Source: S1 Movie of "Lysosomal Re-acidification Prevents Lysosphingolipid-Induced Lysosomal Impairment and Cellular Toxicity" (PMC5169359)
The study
The authors apply lipids that accumulate in lysosomal storage disorders, such as psychosine (Krabbe disease), to cultured oligodendrocyte progenitor cells (O-2A/OPCs), measure lysosomal pH and other cell functions, and test candidate protective drugs.

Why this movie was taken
It is the vehicle condition (0.01% DMSO) of a set of three; the other two movies use 100 nM bafilomycin A (a V-ATPase inhibitor) or 1 µM psychosine. Live wild-type rat O-2A/OPCs, purified from corpus callosum, were loaded with a ratiometric lysosomal pH dye (per the methods, LysoSensor Yellow/Blue Dextran, 24 h). Emission is read near 450 nm and 521 nm, and the ratio reports pH. The frames show green and blue signal; the paper does not state which display colour is which channel, so colour alone should not be read as acidic or alkaline. Single field, confocal. The printed clock runs from 0 to 4 min 55 s; the frame interval is not stated. Whether DMSO was added before or at the first frame is not stated. Scale bar 50 µm.

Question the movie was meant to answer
Does the dye signal in these cells change over about 5 min in vehicle, and if so how?

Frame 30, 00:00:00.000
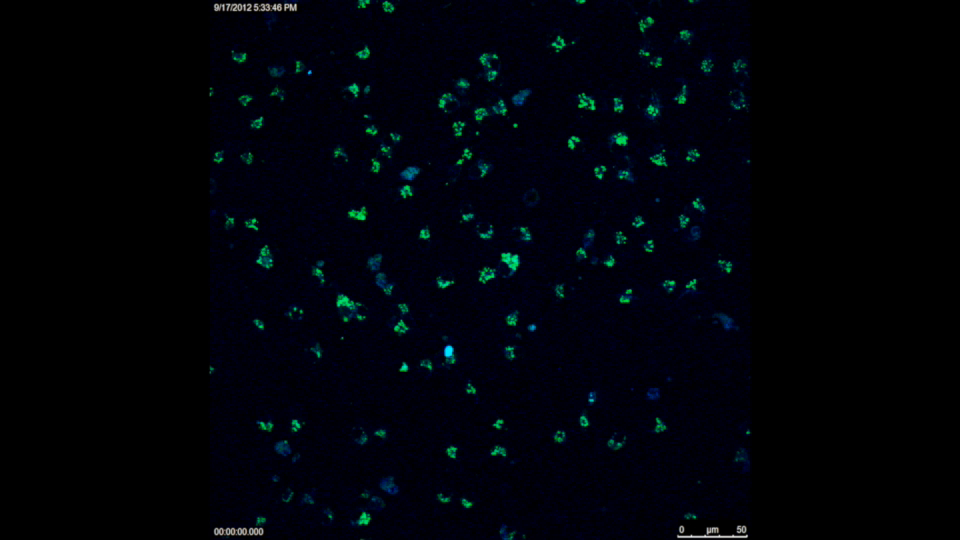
These oligodendrocyte progenitors, the cells that normally give rise to myelinating oligodendrocytes, have packed an endocytosed pH-sensing dextran into their lysosomes. Cells take up such dextran by fluid-phase endocytosis and cannot digest it, so over a 24 h load it collects in late endosomes and lysosomes. There the V-ATPase spends ATP to pump protons in, counter-ion fluxes limit the opposing voltage, and protons leak back out; in most cells this balance holds the lumen near pH 4.5–5, where acid hydrolases degrade lipids such as psychosine. The vehicle movie asks whether that balance, and the dye reporting it, stays steady without an inhibitor or added lipid.

At time zero most cells appear to have intact, loaded lysosomes: discrete puncta crowd into clusters roughly 10 µm across, many curving around a dark centre that is probably the nucleus. The same emission channel dominates in all of these clusters, but the balance between channels differs almost twofold from cell to cell. That spread could be real pH differences or varying amounts of cytoplasmic haze, and without the ratio calibration no pH can be read. A minority of cells instead show dim, diffuse signal mostly from the other channel; they may be dying, poorly loaded, or seen mainly by autofluorescence. One compact, intensely bright body is probably a dead cell or debris.

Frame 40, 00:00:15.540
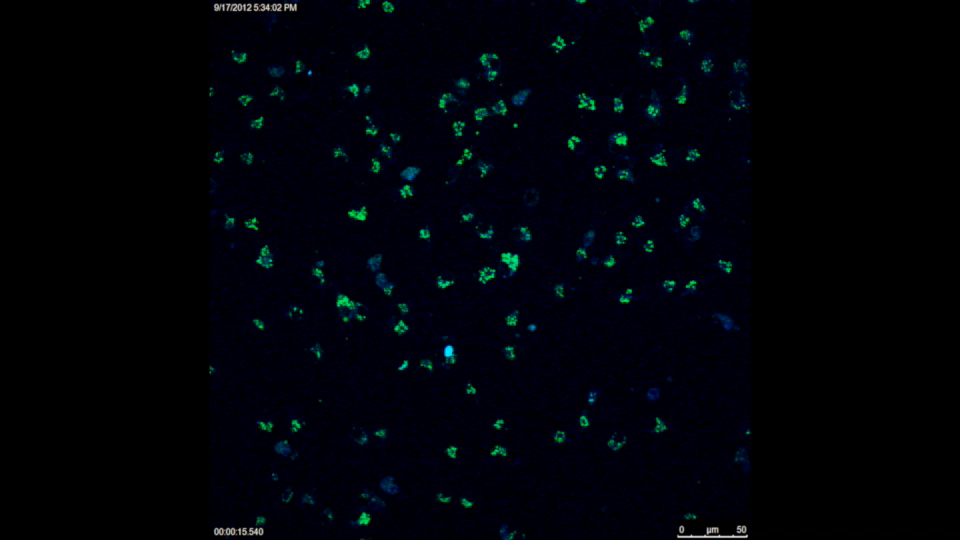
The progenitors keep their lysosomes loaded, but the dye signal is already slipping: between these two samples the dominant-channel signal falls in about nine of ten loaded clusters, typically by 4%, and the second channel falls by about 2%. A small loss shared by so many separate cells points to something acting on all of them, such as bleaching by the scan, a slight focus shift, or a small common pH change. The same channel still dominates the puncta, so no abrupt collapse of the proton gradient is under way. In other cells, lysosomes drift alkaline over minutes even when the V-ATPase is blocked, so 15 s is a weak test of pump and leak.

The lysosomes themselves are not frozen. Puncta rearrange slightly within several clusters, and one compact cluster, near the brightest body, becomes a slanted crescent that carries more of both channels than most. Dynein and kinesin can carry lysosomes several micrometres along microtubules in this time, so transport is one possible cause, though cell movement or a small focus change could do the same.

The diffusely labelled cells stay as they were, apart from losing some of their weak dominant-channel signal, and no punctate cell visibly joins them, so there is no sign of new dye leakage.

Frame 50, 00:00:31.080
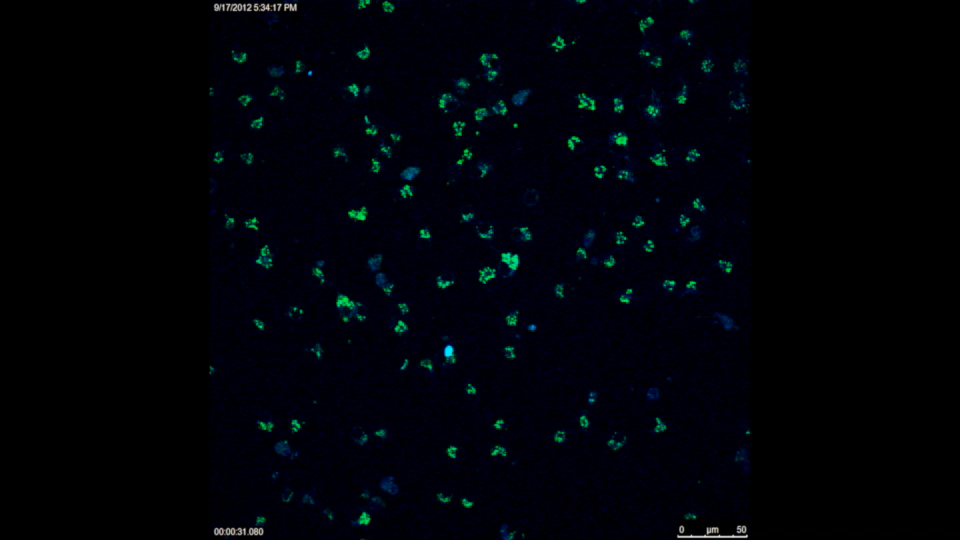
The progenitors' loaded lysosomes dim again, and together: by 31 s the typical cluster has lost about 7% of its starting dominant-channel signal and 3% of the second, and almost every cluster is below where it began. Puncta keep their place, their outline and their dominant channel. A shared, gradual loss from clusters that do not disperse fits bleaching or a small focus shift better than lysosomes breaking open, but a slight common pH change could contribute.

The crescent cluster beside the brightest body changes much faster than this, halving its dominant-channel signal as it thins to a dimmer sliver, with both channels falling. A pH shift alone should mainly change the ratio between channels, and no diffuse glow appears around it as leaked dextran might produce. I now favour the object moving, rounding or turning, carrying its lysosomes out of the thin confocal section, over motor transport of individual lysosomes, though local dye loss remains possible.

Elsewhere, puncta shift only slightly within clusters, consistent with lysosomes jostling around the nucleus. The diffusely labelled cells persist without obvious additions.

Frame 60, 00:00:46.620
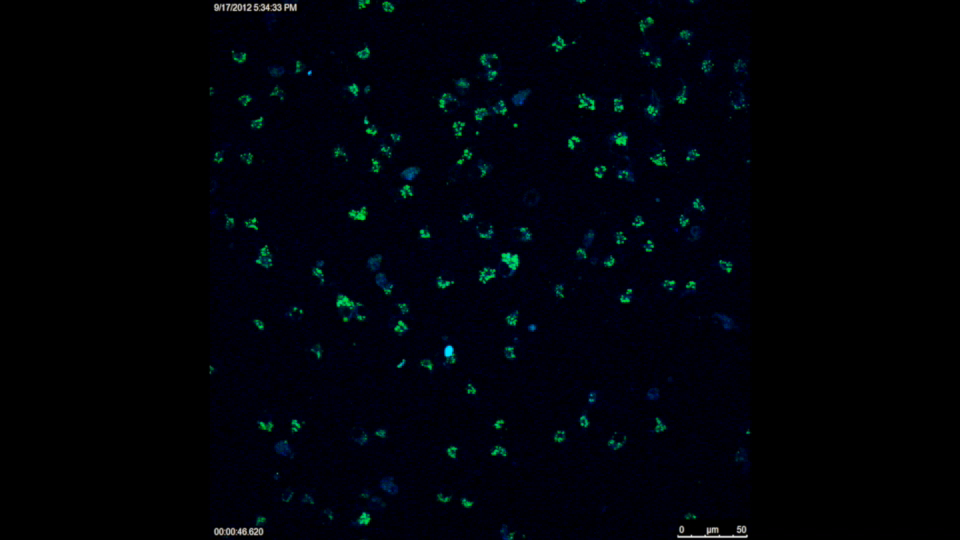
The progenitors' lysosomes go on dimming in step, with the typical cluster now about 10% below its starting dominant-channel signal and 5% down in the second. The same channel still dominates the puncta, clusters keep their place around the nucleus, and no punctate cell has visibly turned diffuse. So the vehicle has caused no abrupt loss of dye retention, but the dye signal is not constant, and its cause is not yet clear.

The sliver beside the brightest body does something different: it tilts further and partly brightens, with relatively more of the second channel. This weakens my idea that it was steadily leaving the optical section, and dye loss too, since its signal has partly returned. Turning as one piece suggests a small, loosely attached cell or fragment tumbling through the focal plane, rather than motors moving lysosomes one by one. Its channel balance could reflect a real local pH change, but the two emissions may also have been sampled at slightly different moments as it moved, so I would not read pH from it.

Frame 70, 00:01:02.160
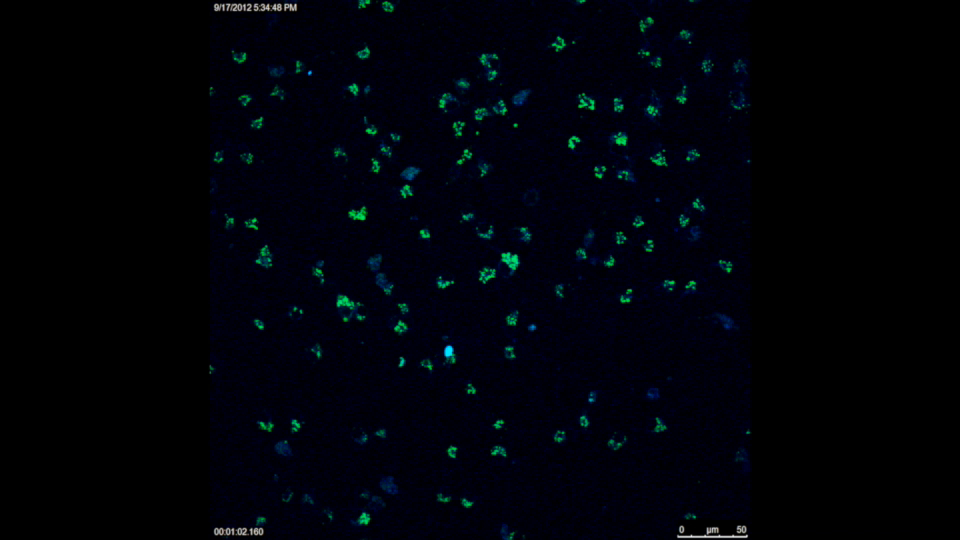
The progenitors pass one minute with their lysosomes still fading together, now about 12% below the start in the dominant channel and 6% in the second. The loss per sample is already smaller than at first. The two channels do not fall equally, and this matters for the biology: in work with this dye in macrophages, emission between 500 and 600 nm was the pH-sensitive band and emission below 494 nm the pH-independent one (PMC12570321). If the dominant channel here is the longer-wavelength one, a slight rise in pH could produce such a loss; unequal bleaching, or steady autofluorescence under the second channel, could produce it too.

The sliver beside the brightest body swings more upright and brightens, and its extra second-channel signal falls back. A balance that reverses as the object turns fits a loosely attached cell or fragment tumbling better than sustained alkalinization or acidification, though a brief local pH change is not excluded.

Beside one upper-left cluster, a small labelled body about 8 µm away suddenly loses most of its signal while the cluster remains. It may be outlying lysosomes of that cell leaving the optical section, or a second loose fragment turning; no diffuse glow appears around it to suggest rupture.

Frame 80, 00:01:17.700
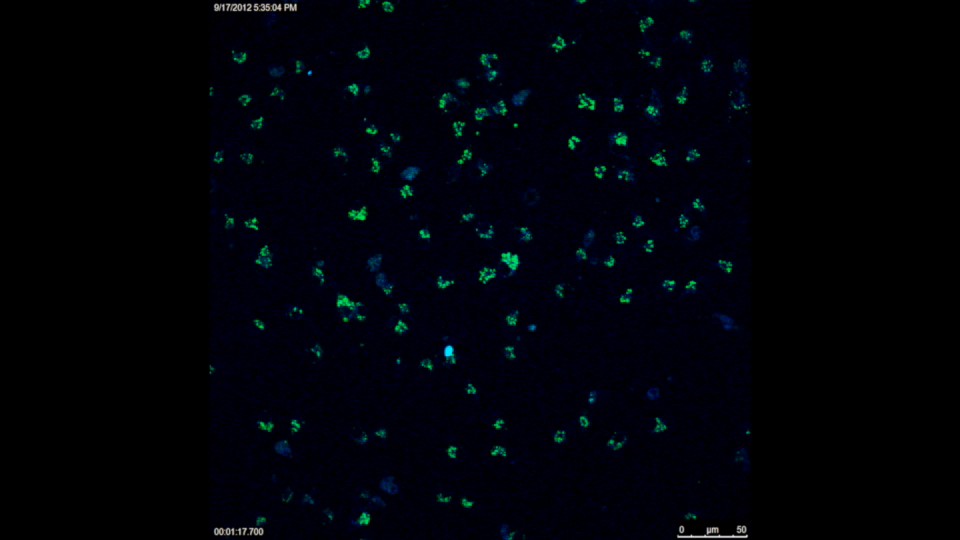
The progenitors' lysosomes are now visibly dimmer as a population: at about 78 s the typical cluster has lost some 14% of its dominant-channel signal and 6% of the second, and every measured cluster is below its start. The same channel still dominates, clusters stay beside their nuclei, and no punctate cell has turned diffuse. The fastest loss came with the first scans, as bleaching or a settling focus would give, but a modest pH drift is not ruled out. Cells toward the upper-right edge include some of the weakest-looking clusters.

The sliver beside the brightest body changes most, shrinking to a small faint spot as both channels fall together. After its earlier dimming and recovery, this fits a loosely attached cell or fragment tilting or drifting almost out of the optical section. Rupture is less likely, since no diffuse glow surrounds it, though leaked dye could dilute below detection.

The small body beside the upper-left cluster also shrinks to a spot while that cluster persists. That local loss fits movement out of focus, of lysosomes or of a loose fragment, better than a cell-wide loss of acidity.

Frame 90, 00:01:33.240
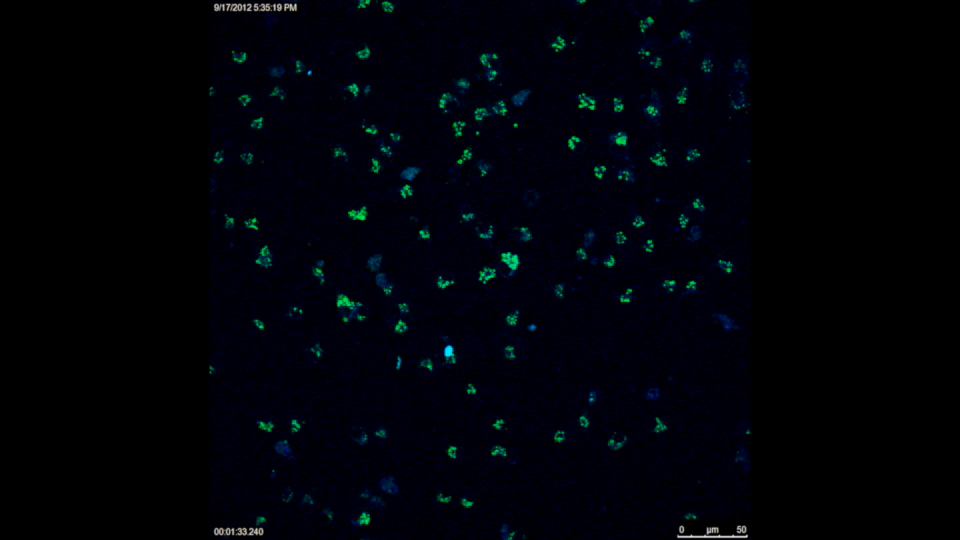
The progenitors' lysosomes dim only slightly further by 93 s, leaving the typical cluster about 15% below its starting dominant-channel signal; each new sample now costs about 1%, against 4% at first. This slowing loss is shared across the field and argues against a collapse of the proton gradient, which would not be expected to spend itself so early. Clusters hold their place and no punctate cell has turned diffuse.

The small body beside the brightest object returns from a faint spot to a thin, upright sliver about 10 µm long carrying both channels. Dye lost by rupture would not be expected to return this way, so the earlier fading was probably the body turning or drifting out of the optical section. Its second channel is now nearly as strong as its dominant one, more than at any earlier sample, so orientation alone may not explain its balance; unequal fading of the two channels or a local pH rise could add to it.

Near the upper-left cluster, the small labelled body now sits about 5 µm from its last position, close against the cluster. It may be lysosomes moving back toward the nucleus or a loose fragment passing by; one sample cannot separate these.

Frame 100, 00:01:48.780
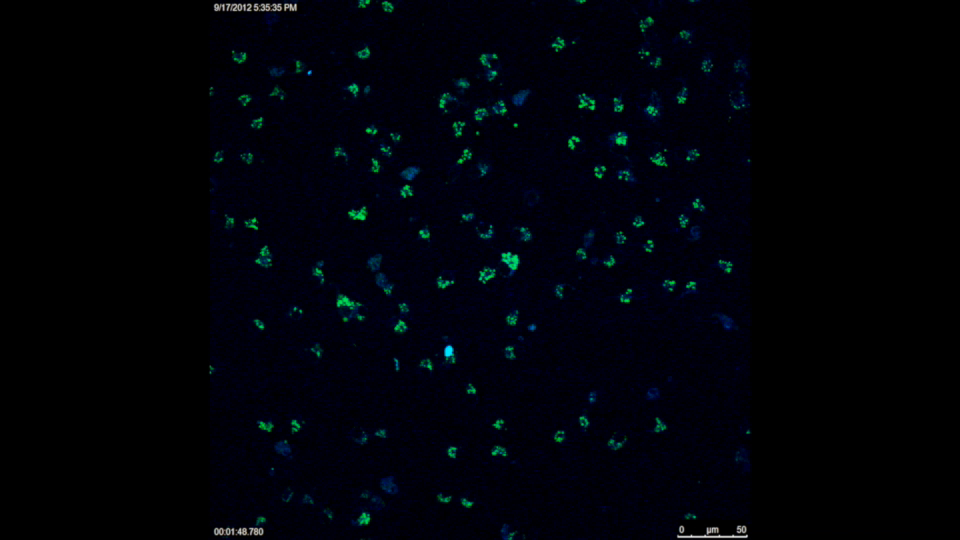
The progenitors' lysosomes keep the same dominant channel and their place beside the nuclei at 109 s, with the typical cluster about 16% dimmer than at the start and losing roughly 1% per sample. Because the puncta stay sharp and no loaded cell turns diffuse, the dye is still inside lysosomes, so widespread dye release is not what dims them. A fast collapse of the proton gradient in vehicle is unlikely; a slow drift would need calibrated ratios to separate from bleaching.

Beside the upper-left cluster, the small labelled body is no longer visible. If it was a group of lysosomes it may have rejoined the cluster, as dynein-driven transport toward the nucleus could achieve, but it could equally have left the optical section. The cluster's own lysosomes have kept their dye.

The sliver beside the brightest body stays thin, its two channels now about equal, and tilts the other way. It has now turned back and forth without the neighbouring clusters following, which supports a loosely attached cell or fragment rocking on its own rather than a focus change across the field.

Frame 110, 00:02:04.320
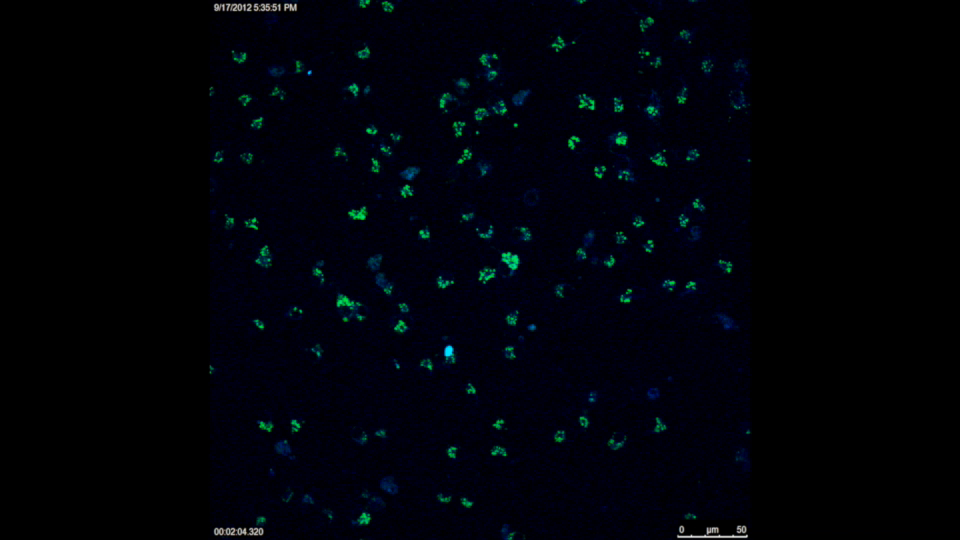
The progenitors' lysosomes keep their dye and their dominant channel past two minutes, with the slow shared fade continuing: the typical cluster is about 16% below its start in the dominant channel and 9% in the second. Puncta only jostle slightly within clusters, and no punctate cell has turned diffuse. The vehicle itself is an unlikely cause of the fade: 0.01% DMSO is only about 1.4 mM, far below the levels generally needed to make membranes leaky, so it should disturb neither the V-ATPase nor proton leak much. Repeated excitation of the dye is a more natural suspect.

The sliver beside the brightest body shortens again to a small, faint, tilted spot, with both channels falling together while neighbouring clusters hold their signal. It faded this way near 78 s and then came back, so it is probably a loose cell or fragment rocking partly out of the optical section once more. Loss of dye this time would be supported only if it fails to return.

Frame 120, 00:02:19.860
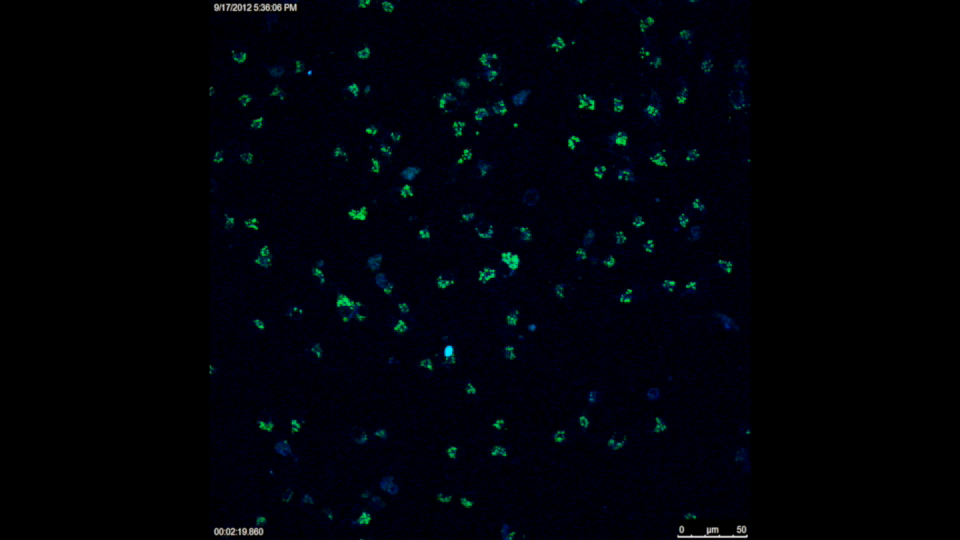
The progenitors' lysosomes stay clustered beside the nuclei and keep their dominant channel at 140 s, while the shared fade creeps on to about 17% in that channel. The second channel has stopped falling, so the cells' overall balance moves a little toward it. The puncta themselves keep nearly the same balance, which suggests that steady haze in the cell body, perhaps autofluorescence, makes up more of the signal as lysosomal dye dims, rather than the lysosomes turning alkaline. No well-loaded cell has turned diffuse.

The small body beside the brightest object now loses its sharp spot almost entirely, leaving a faint, blurred patch mostly in the second channel. It has also travelled about 11 µm since time zero, away from the brightest body, at roughly 280 µm/h. Cultured progenitors crawl at about 10 µm/h on average and up to 120–140 µm/h (PMC3648797), so this is more probably a loose fragment or detached cell drifting in the medium than a migrating progenitor. It has most likely drifted or rocked further out of the optical section. Leakage in a dying fragment is possible, because released dextran would become diffuse and meet a more neutral pH, but its neighbours' behaviour makes a field-wide cause unlikely.

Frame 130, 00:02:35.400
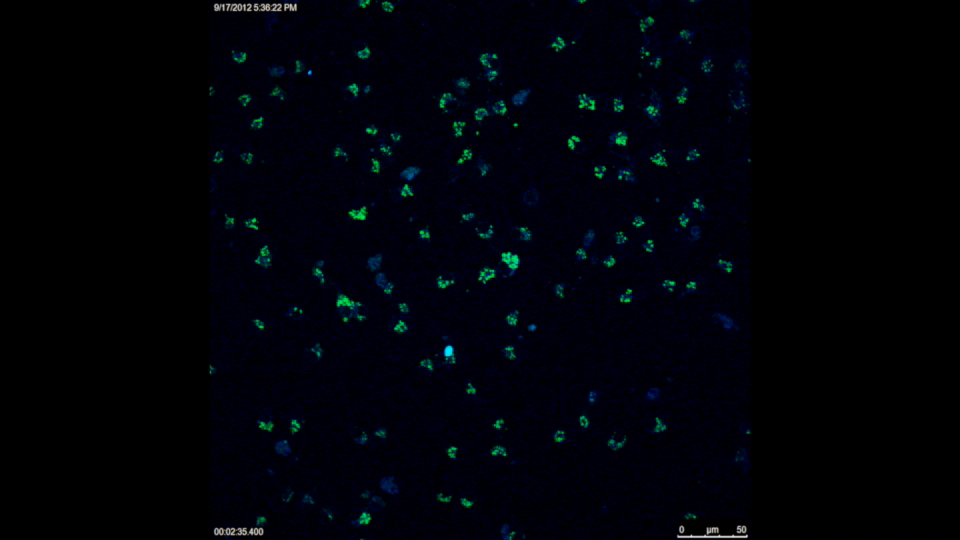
The progenitors' lysosomes again hold their place and dominant channel at 155 s, and their shared fade has slowed further, to about 18% below the start with little change since the last sample. No well-loaded cell has turned diffuse. A loss that levels off like this fits a bleachable portion of the dye or a settling focus better than a pH drift still under way, though it does not measure pH.

The small body beside the brightest object has now lost even its blurred patch: neither puncta nor smear remains above background, while the neighbouring clusters keep their signal. The smear was therefore brief. Having drifted steadily, the body probably continued out of the optical section, which suits a loose cell or fragment. Leakage is not excluded, because dextran freed through a broken plasma membrane could disperse into the medium within seconds. Either way, this is the fate of one object, not a response of the population to vehicle.

Below the central bright clusters, a lone dim punctum appears where none was visible before, probably a peripheral lysosome or dye-bearing fragment entering the thin section.

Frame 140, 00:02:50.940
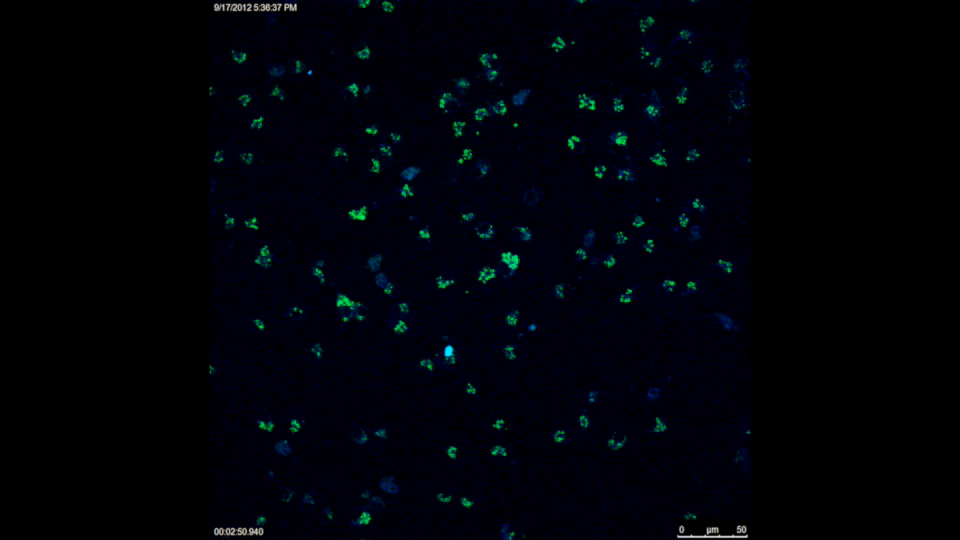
The progenitors' lysosomes change little in this interval: at 171 s the typical cluster stays about 19% below its starting dominant-channel signal and 6% below in the second, and every loaded cluster is dimmer than at time zero. The same channel dominates the puncta, clusters stay beside their nuclei, and no well-loaded cell has turned diffuse. Nearly three minutes in vehicle therefore gives no sign of widespread membrane rupture or a large pH shift. That does not show how hard the V-ATPase is working, since lysosomes with little proton leak could hold their pH with little pumping; the bafilomycin condition tests that dependence.

Within clusters, puncta rearrange only slightly, as expected if lysosomes jostle or move through the thin optical section. The lone punctum below the central bright clusters doubles in brightness, so it is moving into best focus there.

The small body lost from beside the brightest object has not returned. Its absence still fits drift out of the section or dispersal of leaked dextran, while the steady neighbours continue to argue against a field-wide cause.

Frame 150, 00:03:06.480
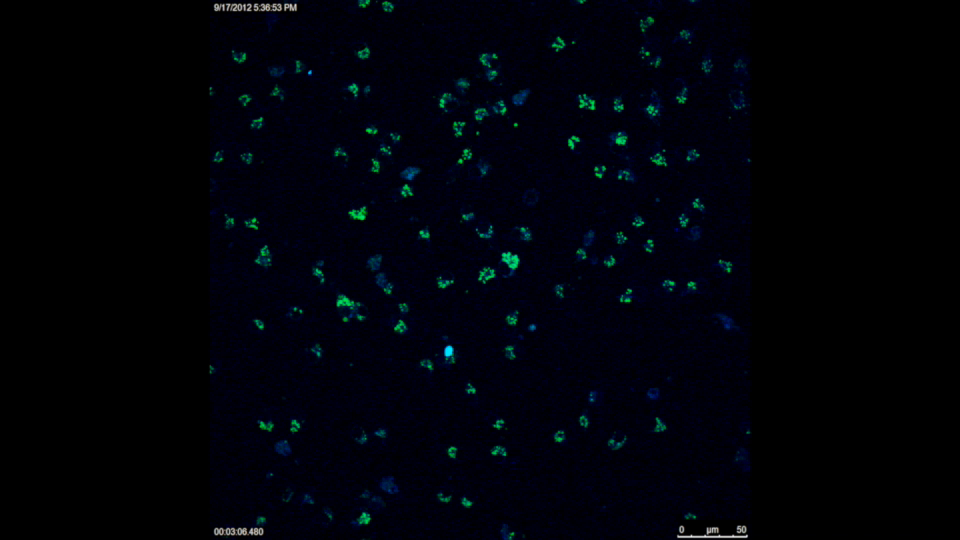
The progenitors' lysosomes stay near the level reached a minute ago: at 186 s the typical cluster is about 19% below its start in the dominant channel but only 6% below in the second. The balance of nearly every cell has moved slightly toward the second channel, although within the brightest puncta it has changed very little. Protonated and unprotonated forms of the dye interconvert far faster than these samples, so bleaching should lower both emissions and largely spare the ratio, whereas a pH change should move it. The near-constant puncta therefore favour bleaching or focus over alkalinization. Bleaching is not proven: the same dye in live macrophages showed none under a weak 405 nm beam (PMC12570321), and the light dose here is unknown.

The lone punctum below the central bright clusters falls back to half its brightness but stays visible, while those clusters persist. It is probably a peripheral lysosome or a dye-bearing fragment shifting through the optical section, rather than evidence of cell-wide dye loss.

The small body lost from beside the brightest object has not clearly returned, so its fate remains unresolved.

